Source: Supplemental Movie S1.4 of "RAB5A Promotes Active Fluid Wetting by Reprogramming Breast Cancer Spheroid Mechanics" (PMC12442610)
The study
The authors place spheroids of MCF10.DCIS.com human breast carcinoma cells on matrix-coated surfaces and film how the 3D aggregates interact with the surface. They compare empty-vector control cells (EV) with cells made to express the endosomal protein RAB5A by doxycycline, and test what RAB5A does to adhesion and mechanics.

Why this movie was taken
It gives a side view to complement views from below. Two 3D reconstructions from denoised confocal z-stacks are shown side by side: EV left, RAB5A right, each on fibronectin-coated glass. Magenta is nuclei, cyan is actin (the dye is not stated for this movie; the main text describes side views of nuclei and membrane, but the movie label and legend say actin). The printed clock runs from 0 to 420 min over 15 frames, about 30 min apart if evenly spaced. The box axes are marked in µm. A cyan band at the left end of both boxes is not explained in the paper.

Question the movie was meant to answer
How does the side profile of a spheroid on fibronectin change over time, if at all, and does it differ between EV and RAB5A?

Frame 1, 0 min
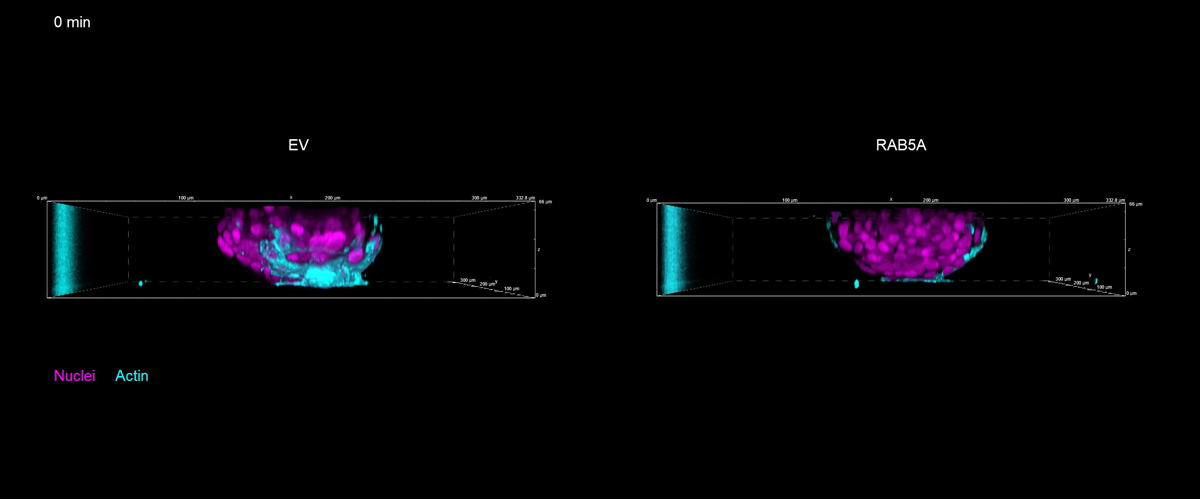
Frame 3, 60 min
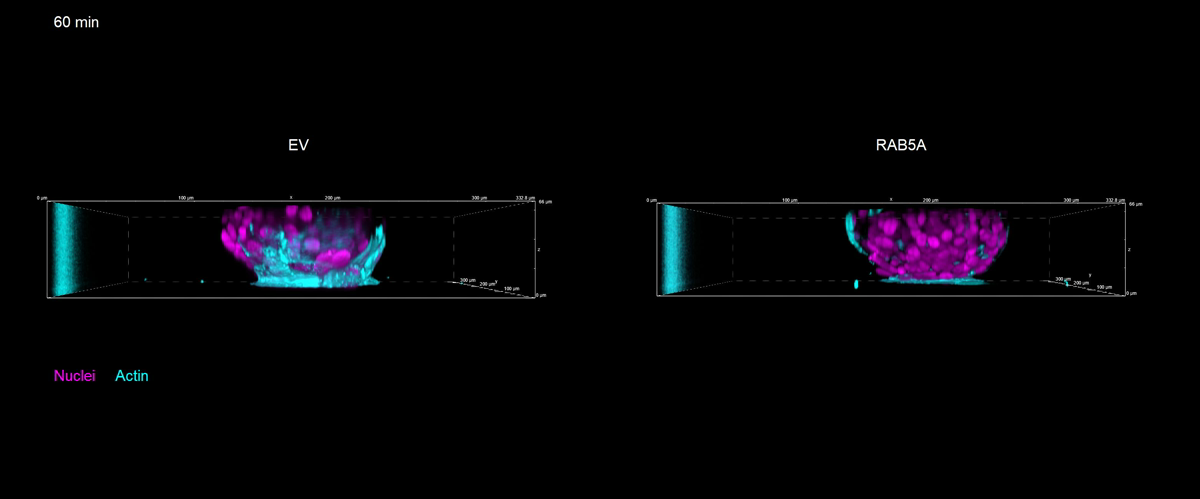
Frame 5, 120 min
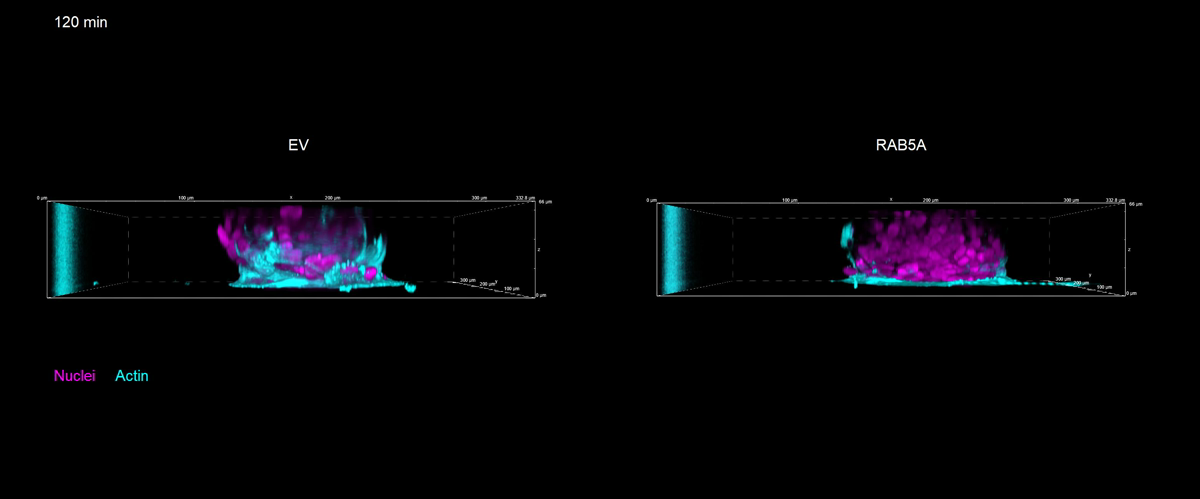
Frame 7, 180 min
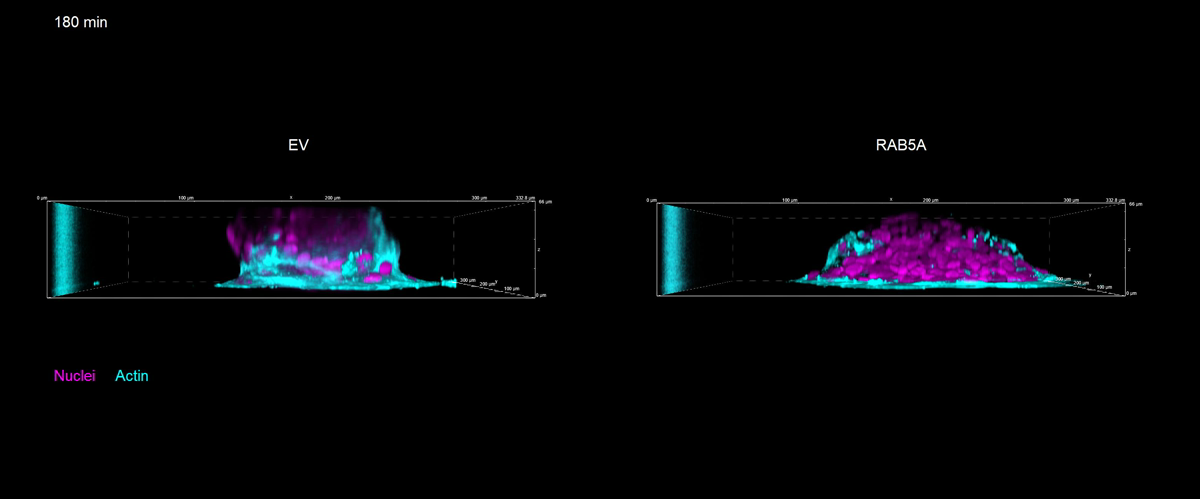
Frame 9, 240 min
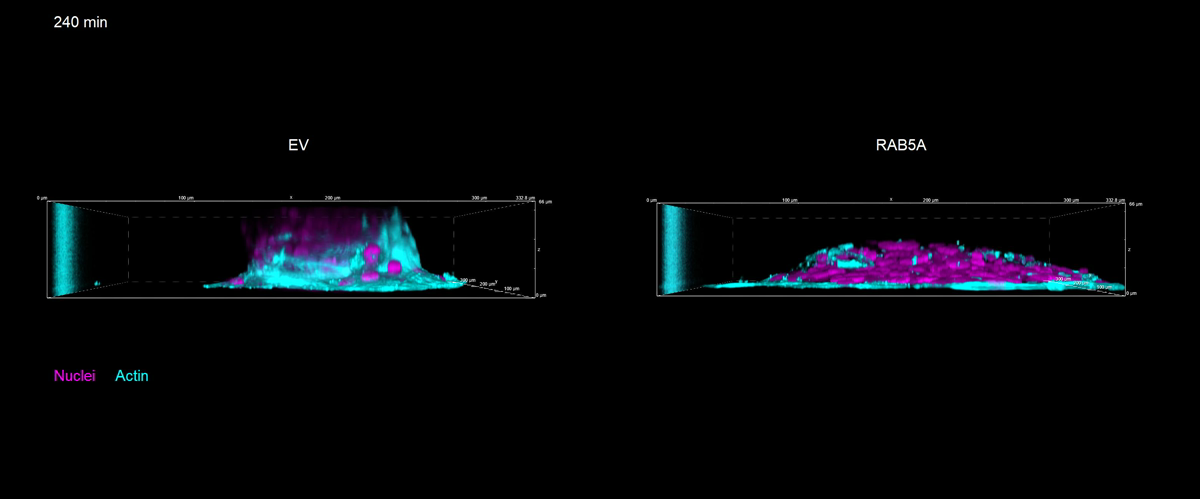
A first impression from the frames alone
In EV, some flank nuclei rise while nearby ones sink, suggesting counterflow during slow wetting. Seen: a cluster of large bright nuclei on the facing flank descends over the first 3 h, by roughly 10-15 µm. Two other nuclei that become visible beside the actin-rich flank near the foot at about 90-120 min appear to move upward, by several micrometres to about 10 µm, until about 240 min. They then stall and drift slightly down. Traction pulling everything down and outward does not predict rising nuclei next to an expanding foot. Inference: EV tissue may recirculate or roll, or crowded basal cells may be pushed upward, so traction is dissipated in internal flow instead of lowering the core. Movement away from the viewer would also look like a rise in this perspective, and the known turning of the spheroid may contribute.

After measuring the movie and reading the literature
Two edge nuclei rise one cell height
In one slowly spreading control spheroid, two cells on one flank rose by about one nucleus height, but most of the nearby sinking came earlier while the whole ball rolled, so the movie does not establish a circulating flow.

Two limits come first. This is one EV spheroid with two well-seen rising nuclei, and the z-stacks needed to test the cause are not available.

The rise is real in the rendered movie. Nucleus A, beside the foot, climbs 13 px between 90 and 210 min and both its edges go up. Nucleus B climbs 19 px by centroid, part of it unmasking; its lower edge climbs 10 px. That is about 10 µm for A and at least 8 µm for B, about one nucleus. Blind seeding and tracking finds 3 risers among 27 EV tracks in frames 4-6, and two of them are A and B.

Movement in depth cannot fake it: the shift needed would put both nuclei outside the imaged box. The bottom-view movie shows the same spheroid, with debris where the side-view geometry predicts it. The floor does not rise.

The counterflow reading is weaker. The bright cluster sinks about 18 µm, but two thirds is done by 60 min, before the rise begins. In frames 2-3 the left flank goes up as the right goes down, as in a rolling ball. The two headline movements are therefore largely successive. They are not wholly so: 5 of 27 tracks sink while A and B rise.

The rise begins locally on the right-front flank. A low nucleus, C, appears near A's former place and under B, and the bottom view has a nucleus on its predicted line in 7 of 7 frames, moving out with the foot. Cells crawling out at the base may leave others one layer up. This is an inference from positions. Against it, other nuclei, some on the left flank, also rise in frames 6-9. An actin-rich flank lifting its cells is a fair rival.

Recirculation is known in aggregates confined to adhesive patterns, where cells rise at the border and move inward. I first argued that these risers move outward. A body-centred measurement does not bear that out: A holds its place near the flank, and B drifts inward by 11 px, then returns. So recirculation is less firmly excluded than I had said, but no sustained inward return is seen.

Rises are rarer in RAB5A, 3 of 62 against 16 of 91 overlapping tracks, one spheroid each. The source paper uses these views for shape and reports forces, not nuclear height, in what I read. Fig S1e was not available to me.

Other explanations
Tissue recirculation (counterflow), about 15%, raised. For: published for confined aggregates (PMC11285874); 3 rise and 5 sink of 27 in frames 4-6; B drifts inward by 11 px relative to the body's middle in frames 4-9 (46.5 to 35.5). Against: A shows no lasting inward motion (61.7 at frame 4, 58.2 at 9, 74.6 at 12), B returns to 45.8, both later settle, and most of the cluster's sinking precedes the rise.
Actin-rich flank lifting its own cells, about 15%. For: a comb of actin spikes rises with B (by eye); the bright band's top climbs from row 279 to 248 in frames 6-12. Against: much of that climb follows A's rise.
Whole-spheroid tilt or roll contributing to the rise, about 10%. For: the body translates right by about 34 px in frames 4-12 and some left-flank tracks also rise in 6-9. Against: the non-right bands do not show a matching descent in 5-7.
Unmasking or tracking error, about 10%. For: B's visible height grows from 4 to 18 px. Against: A's two edges rise 16 and 11 px.
Perspective: excluded for A and B.

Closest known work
PMC11285874 (opened by passages): Confinement induces internal flows in adherent cell aggregates, 2024. Same: cells at the foot of a partly wet aggregate move up off the surface while others spread outward. Differs: adhesion is confined, its cells then move inward, upward motion is inferred from out-of-focus DIC. Left as new here: height seen directly for 2 nuclei on uniform fibronectin, holding their place near the flank. PMC12442610 (source, opened): traction, no vertical tracks. PMC5691206 (not opened, search entry only): monolayer expanding around an aggregate.

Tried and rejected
My earlier argument that the risers keep moving outward: withdrawn. Relative to the body's middle A goes 61.7 to 58.2 px and B 46.5 to 35.5 in frames 4-9; their rightward motion is mostly the body's own. Foot-relative values are unusable: the first foot detector jumps and the second includes the box axis from frame 7. Perspective and floor drift: rejected. One rigid roll for everything: not supported. PIV vector fractions: noisy, upward vectors in both conditions. Bottom-view matching of A after frame 4 and of B: ambiguous. Literature searches: one relevant paper.

